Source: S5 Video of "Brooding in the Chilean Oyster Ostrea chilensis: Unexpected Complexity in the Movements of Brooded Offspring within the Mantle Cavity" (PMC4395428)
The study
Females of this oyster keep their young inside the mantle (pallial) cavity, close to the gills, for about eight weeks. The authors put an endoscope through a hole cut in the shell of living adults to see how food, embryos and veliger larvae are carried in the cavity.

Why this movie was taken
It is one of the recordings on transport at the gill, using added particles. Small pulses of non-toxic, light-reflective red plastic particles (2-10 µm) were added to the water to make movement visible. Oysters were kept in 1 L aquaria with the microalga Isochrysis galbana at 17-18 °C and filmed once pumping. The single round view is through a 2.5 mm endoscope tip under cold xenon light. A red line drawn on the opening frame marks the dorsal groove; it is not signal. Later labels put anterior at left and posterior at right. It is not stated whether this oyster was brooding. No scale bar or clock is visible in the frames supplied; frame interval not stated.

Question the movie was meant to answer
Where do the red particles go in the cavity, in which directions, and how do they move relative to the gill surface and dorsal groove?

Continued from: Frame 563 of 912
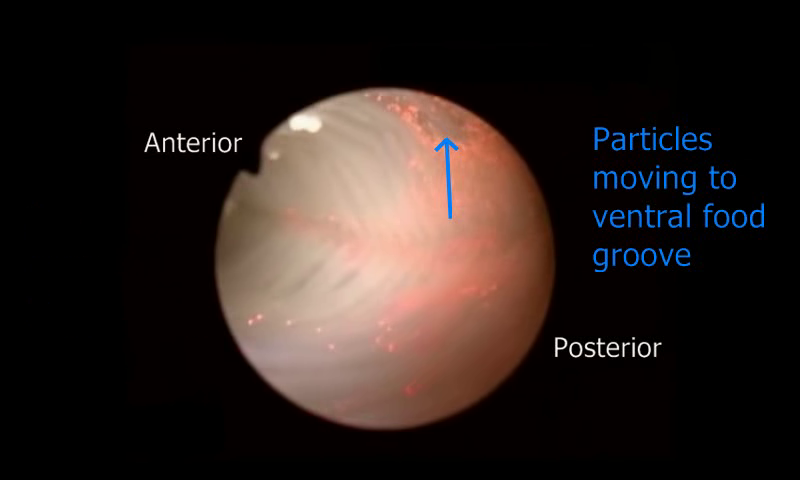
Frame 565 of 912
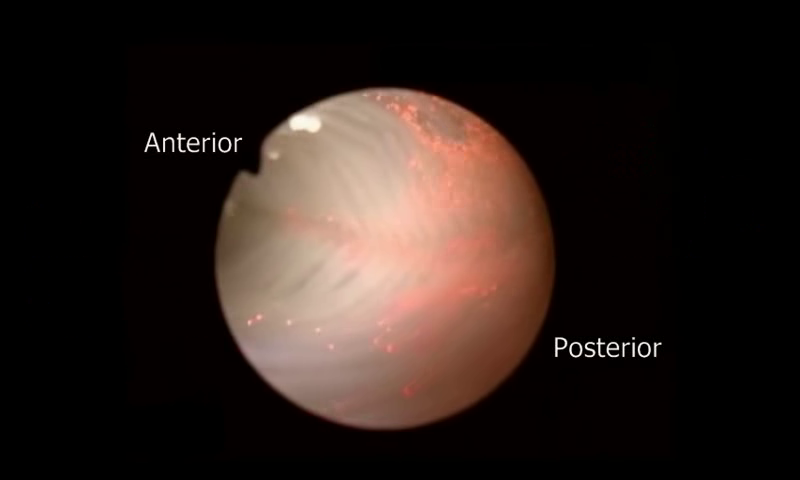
The oyster's tracer distribution hardly changes over these two frames: the tongue along the dorsal groove keeps its length, the flanking filaments stay still, and the patch on one face keeps its cleared centre. Only the elongated body on the other face slips very slightly further ventrally and anteriorly, continuing its steady path. No step this small can test ciliary speed.

With the authors' arrow gone, the tissue between groove and patch can be seen, and it carries scattered grains in a loose band linking the two. This suits their reading that this gill face conveys particles toward a ventral food groove, probably by frontal cilia along the filaments. A band is not yet a direction, though: the same grains could be left behind as the cloud thins, or hang in the water above. Individual grains moving along it, away from the dorsal groove, would decide. The slightly stronger tint is probably image encoding, not fresh tracer.

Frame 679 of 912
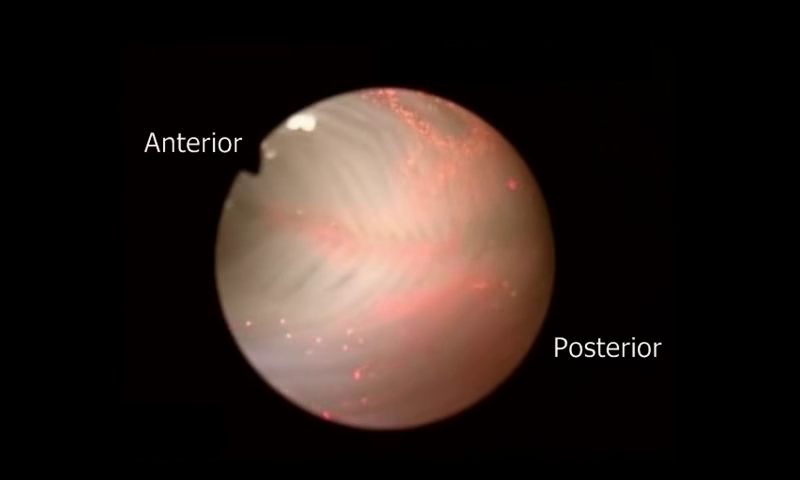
The oyster's dorsal groove now gives its clearest sign of carrying the tracer stream anteriorly: a speck within the tongue can be followed in steady, small steps toward its tip, over about 9% of the view's width, and a denser clump behind it shifts the same way. The gill itself creeps anteriorly too, but only by about 1%, so tissue sliding cannot explain this. The supply stretching the tongue is therefore not just lingering haze, and a ciliated groove current toward the palps fits well.

The overlying cloud clears, first near the posterior edge, exposing nearly still gill between groove and patch. The band linking them thins, and a few of its grains seem to edge away from the groove, weakly supporting frontal ciliary transport ventrally. The patch shrinks to a granular string bordering bare tissue.

On the second face, the elongated body reaches the ventral edge of the view, another follows, and smaller grains file anteriorly, a pair leaving the view. The row nearer the groove still slips posteriorly, so layered flow persists. A lone large grain appears late at the posterior edge, its path unknown.

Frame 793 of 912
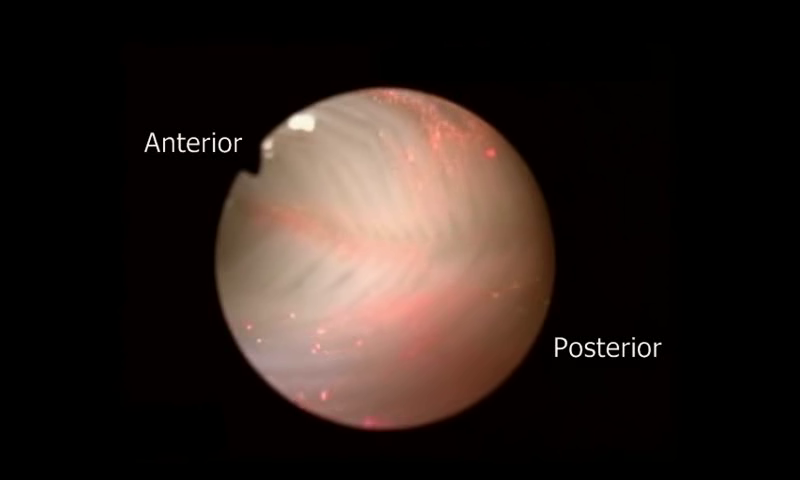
The oyster's gill now clears tracer along separate routes, and the movement away from the dorsal groove can at last be followed in single grains. The lone large grain, whose path was unknown, advances steadily ventrally and slightly anteriorly, while a small grain leading the thinning band runs the same way along nearly still filaments. These paths support frontal cilia carrying captured particles toward a ventral groove, with the remaining patch now crowded against the edge of the view. Arrival in that groove is still unseen, and some grains may ride in water just above the cilia.

In the dorsal groove, the dense clump travels anteriorly as a pulse, over about 10% of the view's width, staying the densest part of the tongue and even strengthening. The tip reaches about 5% farther and the stretch behind the clump thins. The gill's own creep is far smaller, so the groove is moving a recognisable batch toward the palps.

On the second face, the second elongated body nears the ventral edge of view and smaller grains creep anteriorly. The posterior row still slips posteriorly and fades, so layered flow persists.

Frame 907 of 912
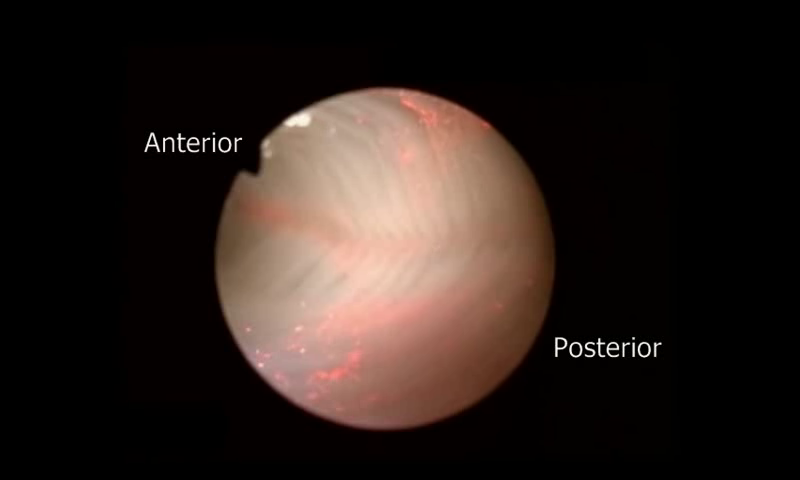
The oyster's gill finishes the movie by moving much of the remaining tracer as coherent material. On the second face, a diffuse streak in the cloud travels steadily anteriorly and slightly ventrally, sharpening into a bright, granular string. It probably comes into focus nearer the tissue; holding together would suit mucus binding, though simple clumping is possible. Neighbouring small grains move the same way, and the second elongated body leaves the view.

Because these paths are now more anterior than ventral, I leaned too heavily on frontal cilia for this face; an anterior current or tract probably contributes.

In the dorsal groove, the dense pulse moves on anteriorly by about 6% of the view's width, and the tongue's tip comes close to the anterior edge. The stretch behind the pulse thins but does not empty, as expected of a batch passing toward the palps with some residue or slower material behind it. On the first face, the large grain reaches the edge of view and the patch thins to a string there, consistent with ventral transport. Neither the ventral groove nor the mouth is seen, so final capture remains unshown.

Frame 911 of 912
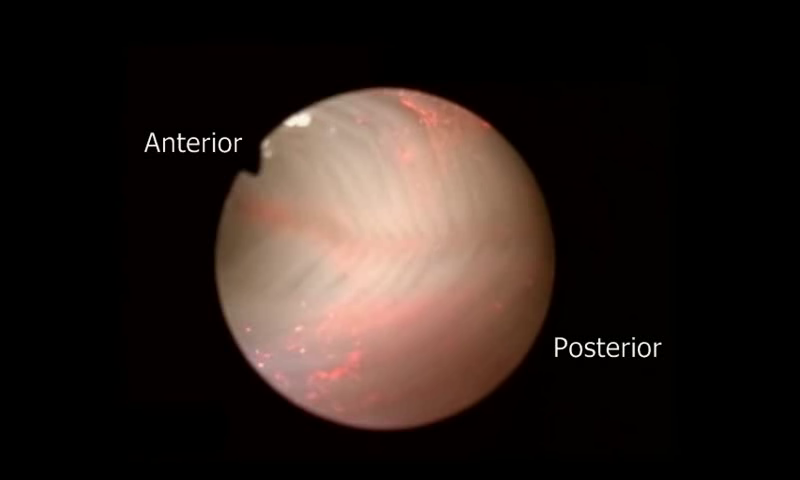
The oyster's gill shows no clear transport over these last few frames: the granular string and neighbouring grains on the second face shift anteriorly by no more than the flicker, and the filaments stay still. An interval this short says only that transport is slow, not that the cilia have stopped.

Tracer ends the movie in three places: a dense stretch of dorsal groove near the anterior edge, a granular string far from the groove on the first face, and string and grains on the second. Together with the earlier paths, this supports anterior groove transport alongside ciliary movement over the gill faces, with separate flow in the overlying water.

A faint tint still trails posteriorly from the dense stretch along the line where the filaments meet. It may be slower or residual material, possibly held in mucus. Ciliary beat, mucus and delivery to the palps remain unseen.

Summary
The oyster's gill works as a conveyor. In oysters generally, lateral cilia drive water, while frontal cilia move particles over the gill (PMC4968879) to dorsal or ventral food grooves leading toward the palps. Real times are unknown, so frame numbers serve.

Tracer entered abruptly from the posterior side by frame 17 and reached the anterior edge by about frame 21, probably pushed partly by the addition itself. The rush then stopped, and from about frame 29 the cloud streamed posteriorly over the groove and first face, at nearly constant speed from frame 45 to 160; its anterior margin visibly pulled back from about frame 125 and nearly stalled by frame 371. Meanwhile pale specks on the dorsal groove line crept anteriorly, before the tracer came and again after the cloud uncovered them. As the cloud thinned, a tongue of tracer emerged along the groove (by frame 475) and lengthened anteriorly, a speck could be followed within it (frames 565-679), and a dense pulse travelled along it (frames 679-907). Material on both flanking faces moved away from the groove. At frame 911 tracer remained in the anterior groove and as granular strings on both faces.

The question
The movie answers this partly. Tracer moves anteriorly along the dorsal groove, best supported by the lengthening tongue (frames 475-793), the followed speck (frames 565-679) and the moving dense pulse (frames 679-907). The gill itself creeps anteriorly by only about 2% of the view's width after frame 475, far less than the tracer. On the first face, grains move ventrally and somewhat anteriorly (from about frame 385), most clearly as single grains along the filaments (frames 679-793). On the second, material moves ventrally and anteriorly, becoming mainly anterior late (frames 793-907). The cloud streams posteriorly (frames 29-329), probably in overlying water.

These routes resemble those the authors label for embryos in companion recordings: anterior along the dorsal groove and posterior in a counter-current (S11), and over the lamella to the ventral groove (S4). That is a likeness of directions, not a test. Depth is unresolved, so contact with the gill surface is inferred. Entry into the ventral groove or mouth is unseen. With no embryos, scale or clock here, real speeds cannot be given.

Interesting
1. Nearby material moves in opposite directions: the cloud streams posteriorly while pale specks and later tracer in the groove go anteriorly. The posterior pace stays nearly constant for over 100 frames, so leftover motion from the addition is an unlikely sole cause. Layered flow could recirculate suspended material, perhaps including embryos. The opposed paths are clear; their depths and cause are not. Depth-resolved tracking after gentler delivery, with cilia active and reversibly inhibited, would test this.

2. Late tracer on the second face travels as a coherent granular string (frames 793-911), while the groove tongue looks diffuse. The gill may bind some particles in mucus and carry others in more fluid suspension. I am fairly sure of the string, unsure of mucus; clumping or focus could explain it. Mucus staining and sampling from both sites would help.

3. The second face's paths turn from ventral toward anterior (frames 475-907). It may have an anterior tract, or flow may change with position. Confidence is moderate, because different grains were followed. Repeated small pulses at mapped sites, with high-speed imaging of cilia, could separate these.

